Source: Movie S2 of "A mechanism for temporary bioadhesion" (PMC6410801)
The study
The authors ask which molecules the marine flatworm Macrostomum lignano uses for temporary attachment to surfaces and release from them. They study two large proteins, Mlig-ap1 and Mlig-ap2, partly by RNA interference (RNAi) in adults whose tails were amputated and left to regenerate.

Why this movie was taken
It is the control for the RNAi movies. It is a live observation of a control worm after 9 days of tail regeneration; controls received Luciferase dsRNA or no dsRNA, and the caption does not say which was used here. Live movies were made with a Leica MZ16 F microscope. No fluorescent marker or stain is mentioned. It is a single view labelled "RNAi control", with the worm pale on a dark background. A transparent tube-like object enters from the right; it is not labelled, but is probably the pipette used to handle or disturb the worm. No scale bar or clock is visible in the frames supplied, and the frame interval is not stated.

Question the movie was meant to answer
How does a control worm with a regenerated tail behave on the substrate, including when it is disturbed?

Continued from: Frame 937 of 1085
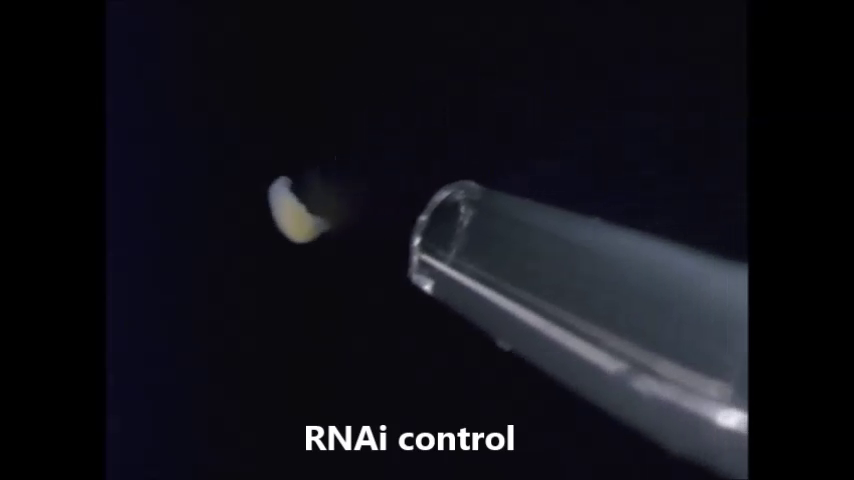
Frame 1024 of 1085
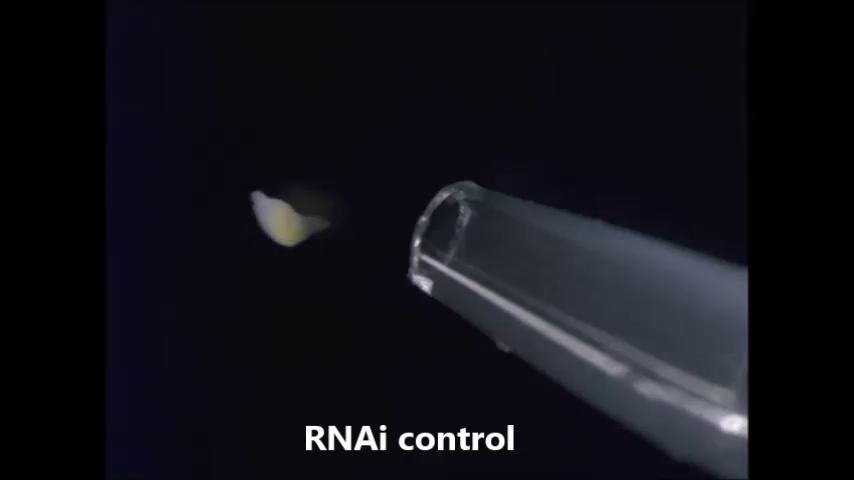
The worm probably keeps its rebuilt tail glued down while its body is swung or bent toward the pipette and back at least three times. The pale head end leans toward the pipette side at 951, 981 and 1009, and points away at 966, 995 and 1024. Each time the tail tip reappears, it is within less than a tenth of a body length of its place at 937. View and pipette are now still, so this is better evidence for anchorage than their shared shifts were.

Alternating suction and outflow would explain the reversals, though no flow is visible and body-wall muscle could drive or amplify them. The 937 posture recurs in this cycle, so my confidence that muscle alone made that curl was too strong. By 1024 the region ahead of the tail plate is drawn thin, as expected if drag loads the glue and anchor cells. The body hides the tail on the inward swings, so brief release and re-gluing remain possible.

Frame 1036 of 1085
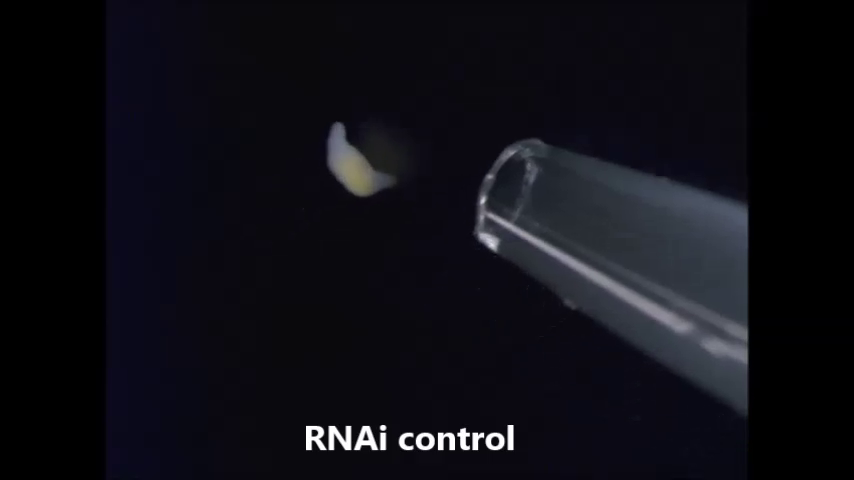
The worm probably stays glued by its rebuilt tail while its forebody swings partly out of the downstream posture seen at 1024. The head turns by about twenty degrees around the tail, mostly by 1028. From 1028 to 1032 the forebody becomes longer and slimmer, then changes little to 1036. As drag eases, longitudinal muscle relaxing, perhaps with circular muscle squeezing, would explain the lengthening. A slight tilt of the body into the focal plane could add to it, and a weak backflow could turn the head, though no flow is visible.

Worm and pipette cross most of a body length together, with tail-to-mouth spacing changing by only a few percent. This again points to a moving view rather than release and gliding. The region ahead of the tail plate remains narrow, but the head makes no fast, strong swing, so the glue is probably only lightly loaded. The worm shows no release or escape.

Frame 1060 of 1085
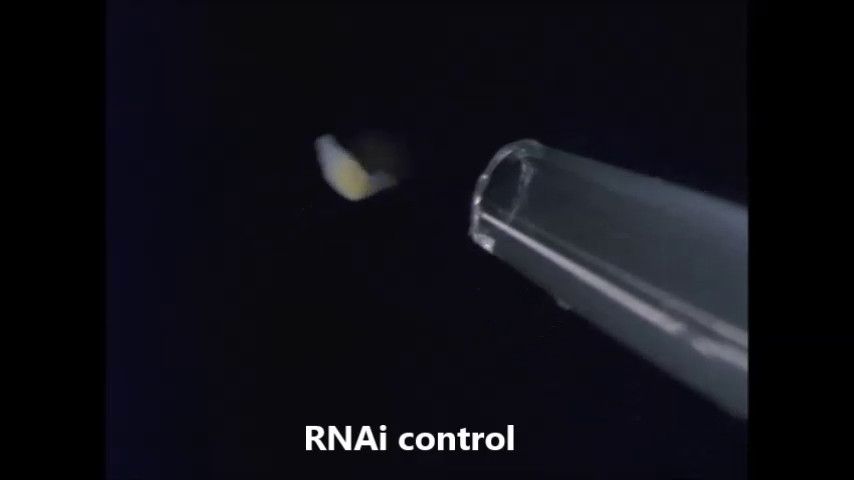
The worm's rebuilt tail probably holds through another sudden pull and then eases back. After little change to 1040, the body swings to point straight away from the pipette by 1044, with the pipette still. A water pulse fits this abrupt start, though no flow is visible. The region ahead of the tail plate is drawn out into a long, thin stalk, while the tail tip stays within a few percent of body length of its place. With the view steady, this is among the clearest evidence of anchorage in this shot, as the load probably passes through the glue to the anchor cells.

By 1048 the forebody is shorter and stouter, probably from longitudinal muscle contraction, though tilt could add to it. It stays downstream until about 1056, then swings back by 1060 close to its 1036 angle as the stalk shortens. Easing drag, elastic recoil and one-sided muscle contraction could all contribute. The pipette's slight final advance leaves the tail behind, and no release is visible.

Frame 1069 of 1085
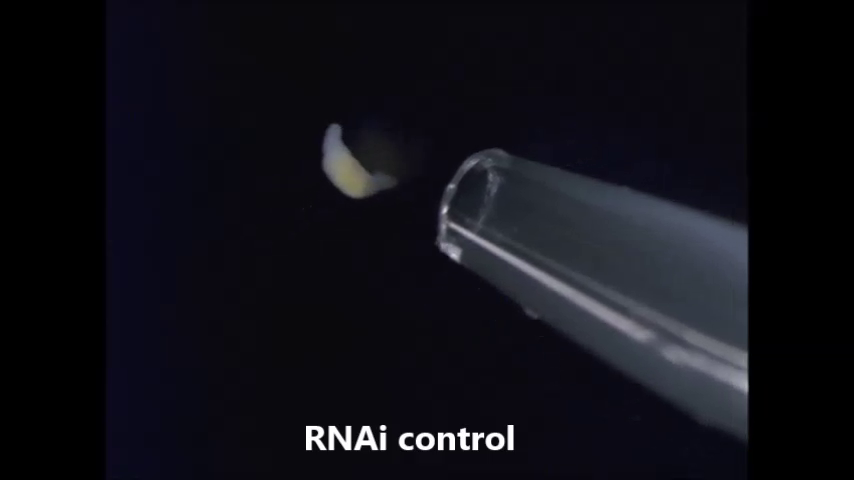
The worm's rebuilt tail stays in place as the forebody continues to uncurl from its downstream posture, so the glue probably still holds under light load. Mostly by 1063, the head turns roughly another ten degrees around the tail and becomes longer and slimmer, bowing gently toward the pipette side. Longitudinal muscle has probably relaxed overall after the contraction at 1048, while staying shorter along the inner flank. Circular muscle squeezing could help, and a slight tilt into focus could exaggerate the lengthening.

The pipette advances in two steps, by about a third of a body length in all, while the tail tip moves by no more than a few percent. The second step, between 1065 and 1067, brings no visible bend or flinch, so the pipette's approach alone does not evoke a response here. This supports water pulses, rather than approach itself, as the likely cause of the abrupt swings. No strong pull tests the bond now, and the worm neither releases nor glides away.

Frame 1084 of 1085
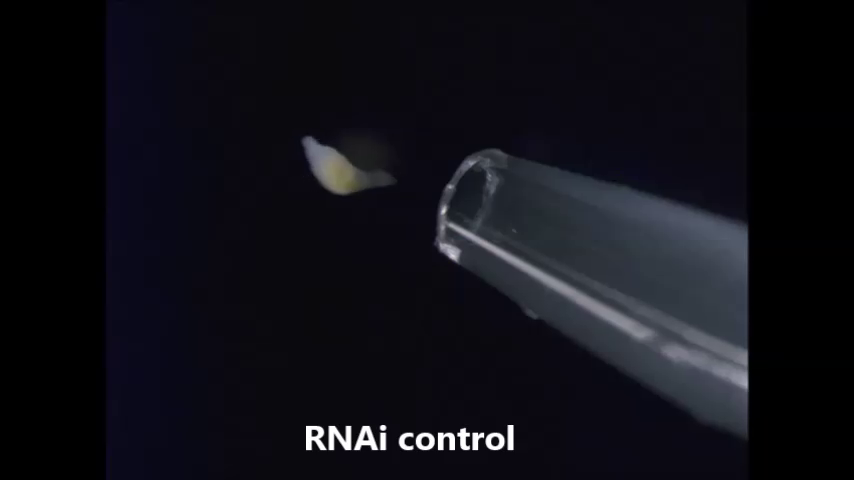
The worm's rebuilt tail probably withstands one more sudden pull, and again the body gives way while the tail does not. After no change to 1071, the forebody blurs with fast motion at 1074, and by 1077 the body has been thrown back from the pipette. The region ahead of the tail plate is drawn into a longer, thinner stalk, yet the tail tip stays within a few percent of body length of its place. The pipette is still, so a water pulse is likely, though none is visible.

The worm stays downstream to 1081. By 1084 the stalk has shortened and the head end is slimmer and reaches out, as expected if drag eases, stretched tissue recoils and forebody longitudinal muscle relaxes. This repeats the sequence of 1040–1060, which favours a mechanical cause over chance bending.

The shot thus supports strong, lasting attachment, but shows no clear voluntary release. The roles of Mlig-ap1 and Mlig-ap2 can be judged only against the RNAi worms.

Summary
In other work, *Macrostomum lignano* grips through adhesive organs in its tail plate. Gland cells secrete glue, anchor cells carry the load, and releasing glands are thought to free the worm. In the published model, Mlig-ap2 binds the substrate and Mlig-ap1 links it to the anchor cell's microvilli (PMC8621496). None of these parts is resolved here.

The worm starts elongated and undisturbed (frame 1). Between about 71 and 89 its tail advances nearly half a body length past specks on the dish, head leading, then stops as the pipette comes near. It holds through an abrupt swing at 123–125. Between 155 and 277 the tail moves on in three steps, at 155–183 (carried farther by a sudden swing to 187), 217–239 and 267–277, about a body length in all, and holds between them. After the pulse at 292–295 it stays within about a tenth of a body length of one place until 659, through further sudden swings near 348, 398, 450 and 496.

A probable cut at 659/660 starts another shot at higher magnification. The pipette is pushed up to or over the tail (725–731) and drawn away again, leaving the worm behind (757–763). The body is later thrown out (847–849), swung to the pipette mouth (859–863) and reversed repeatedly (937–1024). Two last pulls (1040–1044, 1071–1077) draw out the region ahead of the tail plate without moving the tip.

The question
The movie answers it largely. A control worm with a regenerated tail stays attached when disturbed: its free body swings, shortens, curls and re-extends while its tail holds. The best evidence is 119–125, 239–245, 289–295, 1040–1060 and 1069–1084, when the body moves abruptly but the tail tip hardly does. At 757–763 and 1065–1067 the pipette moves without the tail following, so the glass is not holding the worm.

It also very probably releases. Smooth, head-first advances of the tail before or between disturbances fit voluntary detachment, gliding or looping, and renewed grip. The sudden extra shift at 183–187 could instead be slipping. The release mechanism, flow and force are not visible. In the companion movie of an Mlig-ap1 RNAi worm, the body is taken up and expelled by a similar pipette, which these control sequences never show, so the hold here is consistent with a need for the glue proteins. This movie alone cannot separate their roles.

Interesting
1. The region just ahead of the tail plate stretches into a thin stalk under probable load and shortens afterwards (847–849, 1044–1060, 1077–1084). It may act as a compliant tether that softens peak force on the glue. The stretching is fairly clear, the function a guess. Calibrated pulses with high-speed imaging, in normal and muscle-relaxed worms, would separate passive elasticity from muscle tone.

2. The worm shortens soon after sudden pulls (125–139, 1048) and curls after the pulse at 292 (304–313). This could be a mechanosensory contraction that reduces drag. I am moderately to weakly confident, since tilt and backflow could mimic it. Side-view imaging would exclude tilt, and blocking neural transmission would test for a reflex.

3. The tail steps forward several times early on, but after the close pulse at 292 it stays put for more than 350 frames while pulses continue. The worm may suppress release while flow persists. Confidence is low, from one animal. Release latency after graded pulses could be compared with undisturbed worms.

